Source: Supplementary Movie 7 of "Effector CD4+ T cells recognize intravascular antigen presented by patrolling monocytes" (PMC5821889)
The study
The authors use intravital multiphoton microscopy of the kidney in anaesthetised mice to ask how effector CD4+ T cells deal with antigen located inside the capillaries of the glomerulus.

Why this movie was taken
It belongs to experiments filming T cells and MHCII-expressing cells together. OT-II cells (CD4+ T cells specific for an ovalbumin peptide) were activated in culture, labelled with the dye CMTPX and injected into MHCII-EGFP mice, in which MHCII is fused to EGFP. Mice also received the glomerulus-binding antibody 8D1, either alone or carrying the ovalbumin peptide; which one applies here is not stated. OT-II cells are magenta (called red in the text), MHCII+ cells green, and the vessel label Qtracker 655 blue. Single panel showing a glomerulus, after a title card. The printed clock (h:min:s) reads 0:29:30 in the last usable frame; z-stacks were usually taken every 30 s. In this experiment cells were analysed 30–90 min after transfer. No scale is given.

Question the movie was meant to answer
How do OT-II cells and MHCII+ cells in the glomerulus behave relative to each other over time, and do they come into contact?

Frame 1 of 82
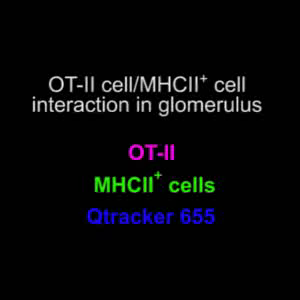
The glomerulus is a tuft of looping capillaries that filters plasma through fenestrated endothelium, basement membrane and podocytes. Its blood flow is fast, yet leukocytes are known from other intravital work to stop and crawl inside these capillaries even without inflammation. Effector CD4+ T cells such as OT-II cells cannot read free antigen: their receptor needs the ovalbumin peptide displayed on MHCII. Some cell must therefore capture the peptide, here potentially delivered by the 8D1 antibody, and present it where a T cell can reach it. Candidates include intravascular monocytes, which patrol the endothelium, and other MHCII-expressing cells in or around the tuft; MHCII-EGFP marks expression but does not identify the cell type.

The experiment probes whether transferred OT-II cells, reported by CMTPX, meet these MHCII+ cells within vessels outlined by Qtracker 655. Recognition would be expected to slow a T cell and prolong contact, whereas chance encounters in a narrow capillary should be brief. Apposition alone would not prove antigen recognition, especially as the antibody condition is not stated.

The state of the glomerulus cannot be judged yet, because this opening frame is a title card naming the three labels and shows no tissue.

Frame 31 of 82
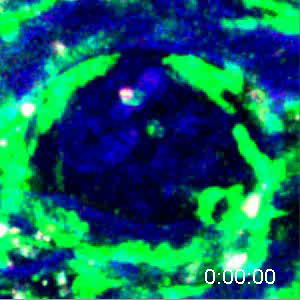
At the start of the recording, the glomerular tuft already holds an OT-II cell pressed against an MHCII+ cell, so the two populations can meet inside the tuft. The CMTPX-bright body abuts a rounder, weaker MHCII-EGFP body near the tuft's edge, beside a stretch of Qtracker-filled capillary. A second small, round MHCII+ cell sits alone deeper in the tuft. Its size and position would suit an intravascular monocyte, but the label cannot settle that. The pair's pale overlap could mean close membrane contact, stacking in depth or signal bleed-through, and one time point cannot say how long they have been together.

Most MHCII-EGFP signal lies outside the tuft, around Bowman's capsule, where interstitial mononuclear phagocytes are known to form a dense network; tubular autofluorescence may add to it. Those cells are separated from the capillary lumen by Bowman's space and the capsule, so the sparse cells within the tuft are the likelier partners for circulating T cells.

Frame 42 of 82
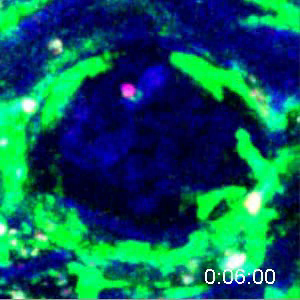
The OT-II cell stays arrested in its capillary for six minutes, and its MHCII+ neighbour is beside it nearly throughout, so this is no brush-past in flowing blood. The T cell remains compact and barely shifts against the adjacent Qtracker-filled loop, showing none of the elongation expected of a crawling cell. Integrin adhesion, probably LFA-1 on endothelial ICAM-1, could hold it there. Peptide–MHCII recognition might add a stop signal, but two cells retained independently side by side would look the same.

Around the pair, MHCII+ cells come and go. The lone one deeper in the tuft is gone within 30 s, and another, as bright and larger, appears at 4 minutes only, far from the T cell. Both were probably carried on by flow, or left the imaged depth.

At that same 4-minute time point the partner's MHCII-EGFP almost disappears, then is back by 5 minutes. Such a quick return suggests a brief change in depth rather than parting. By six minutes the pale overlap has largely resolved into a distinct CMTPX body with a smaller, dimmer MHCII-EGFP crescent, as if less of the partner were in view; contact loss is not evident.

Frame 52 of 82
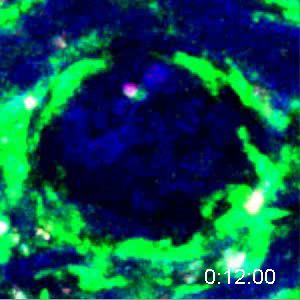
The OT-II cell and its MHCII+ partner remain paired through 12 minutes, while other cells, including a probable second OT-II cell, pass through the same tuft without joining them. Both hold their place beside the Qtracker-filled loop. The MHCII-EGFP crescent stays at the T cell's flank and is clearer now than at six minutes, so its earlier dimming was more likely a shift in position or depth than the start of detachment. Pale overlap at their shared border comes and goes, returning strongly at 7.5 minutes and falling again by 9.5, which fits a pair tilting or moving slightly in depth.

A lone MHCII+ cell with a dim centre appears at 6.5 minutes, another in mid-tuft at 8.5, each in one time point. At 9.5 minutes a small, bright CMTPX body without MHCII-EGFP lies beside the large capillary loops, and it is gone by 10. It is probably another OT-II cell, or part of one, swept through within a minute. Against these brief visits, the pair's persistence suggests active adhesion, to each other or to endothelium. Antigen recognition would strengthen such a contact, but leukocytes can dwell for minutes in glomeruli without it.

The periglomerular MHCII+ network keeps its place but thins slightly. Qtracker signal falls with it, so bleaching or a depth change is likelier than cell movement.

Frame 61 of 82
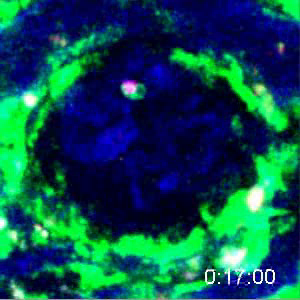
The OT-II cell and its MHCII+ partner are still together at 17 minutes, and more of the partner is in view than at 12. The T cell stays compact and nearly fixed in place. MHCII-EGFP forms a small ring around a dim centre beside it, as expected for a fusion protein in surface membrane and endosomes (PMC3080378) but excluded from the nucleus. The earlier crescent was therefore probably part of this rim rather than a cell mostly hidden beneath the T cell.

From about 13 minutes MHCII-EGFP intermittently edges the T cell's far side, and pale overlap rises to cover most of the T cell, peaking near 16.5 minutes before easing at 17. Such broad overlap was also present at the start, so it need not be a growing contact. Overlap is greatest when the partner shows best, which points to stacking in depth, although a partner spreading over the T cell would also enlarge the area where peptide–MHCII could be sampled. Neither reading shows that the T cell is signalling.

At 14 minutes a bright, lone MHCII+ cell sits in mid-tuft, away from the pair, and is gone 30 s later, another brief visitor.

At 17 minutes, the periglomerular MHCII+ process appears broken, but different Qtracker-filled loops come into view too, so a depth shift is likelier than retraction.

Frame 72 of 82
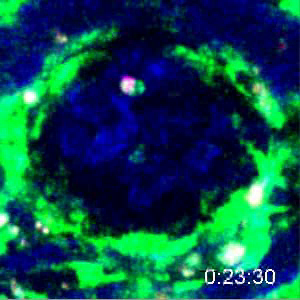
The OT-II cell and its MHCII+ partner remain paired at 23.5 minutes, while other MHCII+ cells differ in how long they stay in the same tuft. One lone cell is present at 18 minutes and gone by 19. Two more show up at 22.5; a minute later the brighter one has vanished, but the one in mid-tuft holds both its place and its signal. The vanished cells were probably carried on with flow or changed depth, whereas the remaining one may be adhering to endothelium. Their thin MHCII-EGFP rims around dim centres fit any MHCII-bearing leukocyte, including monocytes and B cells, which also carry this reporter (PMC3080378). None of them lies next to the T cell.

The pair's contact fluctuates rather than growing steadily: pale overlap waxes and wanes, and at 23.5 minutes the far-side MHCII-EGFP seen in most of this interval is missing. A partner rocking or shifting in depth would explain this better than one spreading steadily. Sustained adhesion is well supported, but antigen recognition remains unproven.

Outside the tuft, one periglomerular MHCII+ band thins and becomes gapped from about 20 minutes, and the gaps persist. The cells there may be reshaping their processes, although the fading around them also fits a slow focus shift.

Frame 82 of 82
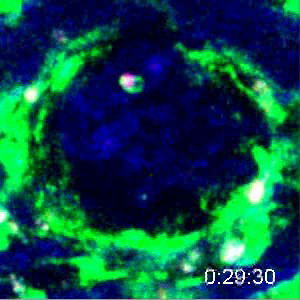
The OT-II cell and its MHCII+ partner stay together to the end at 29.5 minutes, making this an association of about half an hour. The T cell remains compact and, over the whole recording, shifts by only about a third of its diameter against the neighbouring capillary loop. The partner's signal shrinks at 27 minutes and returns by 27.5. In the last time point MHCII-EGFP again edges the T cell's far side as well as the shared border, so the partner may partly wrap or underlie it, but this overlap has come and gone before.

The lone mid-tuft MHCII+ cell holds its place until 28 minutes, more than five minutes in all, and is gone by 28.5. At that moment an elongated MHCII+ profile lies about two T-cell diameters away, beside a capillary loop, and it too is absent at 29.5; it could be the same cell crawling off or a new arrival. Small MHCII+ fragments seen beside the lone cell at 25 minutes are absent by 26. MHCII+ cells can therefore linger here without a visible T-cell partner, probably through their own adhesion to endothelium. In resting mouse glomeruli monocytes stay about 17 minutes on average (PMC10909409), so even the pair's long association fits antigen-dependent contact without requiring it. The antibody condition or a signalling readout would be needed.

Gaps in the periglomerular network open and partly close, favouring focus shifts over lasting remodelling.

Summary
Glomerular capillaries carry fast flow, yet leukocytes can adhere within them, which lets an effector CD4+ T cell inspect MHCII on another retained cell. Here a CMTPX-labelled OT-II cell is already beside an MHCII+ cell when recording starts and stays compact, nearly fixed and paired through 29.5 minutes. The visible overlap fluctuates without a steady trend: broad at the start, nearly gone at 4 and small at 6 minutes, broadest around 16.5, reduced again at 27 and broad at 29.5. It is greatest when the partner shows best, so depth probably explains much of it. Other MHCII+ cells come and go, about ten sightings with nearly all confined to one time point (such as 4, 6.5, 8.5, 14 and 18 minutes), and none beside the T cell. One stays from about 22.5 to 28 minutes without a visible T-cell partner. A probable second OT-II cell appears only at 9.5 minutes, away from any visible lone MHCII+ cell. Integrin adhesion to endothelium or to each other probably holds the pair, and peptide recognition could reinforce it. The denser MHCII+ network around Bowman's capsule broadly keeps its place. It thins by about a quarter, with gaps that open and partly close, while the Qtracker signal also falls, mostly fitting bleaching or focus drift.

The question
The movie answers this partly. It shows clearly that an OT-II cell and an MHCII+ cell can stay closely apposed inside a glomerulus for about half an hour, from frame 31 to frame 82, with frames 42, 52, 61 and 72 showing them still paired. The T cell arrests rather than crawls, while most other MHCII+ cells come and go (frame 72 shows one that lingers alone). Membrane contact is likely, but limited depth resolution prevents proof. With one pair, already together at the start and still together at the end, the movie gives no approach, separation, full duration or frequency.

Nor can it show antigen recognition. Duration alone does not separate the possibilities: in companion movies an OT-II cell stays in a non-inflamed glomerulus for about 25 minutes, and a lone MHCII+ leukocyte, with no labelled T cell in view, keeps its place for about as long. Behaviour is more telling. That OT-II cell elongates and wanders, whereas this one stays round and still, like the static cell with nuclear NFAT in another companion movie. The comparison is suggestive only, because the antibody condition is unstated and there is no signalling readout.

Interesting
First, the T cell's signal looks paler in frames 72 and 82 than in frame 42. MHCII-EGFP membrane could be passing to the T cell (trogocytosis), but it was just as pale in frame 31 and clears again by frame 80, and paleness follows the partner's own visibility. Overlap in depth or bleed-through is therefore likelier, and confidence in transfer is very low. Finer z-sampling, or recovering OT-II cells and measuring surface EGFP, would test it.

Second, a lone MHCII+ cell lingers for over five minutes, so retention need not require a visible T cell. Confidence is moderate to high, because a companion movie shows far longer lone retention, although depth shifts affect entry and exit times. Monocyte and B-cell reporters plus integrin blockade would identify the cell and its adhesion.

Third, the partner's MHCII-EGFP forms a rim around a dim centre, and at times, first around 13 minutes, edges both sides of the T cell. It could be wrapping its partner. Confidence is low; a membrane dye, a calcium reporter in the T cell and an MHCII-blocking antibody would separate wrapping from stacking and test for signalling.

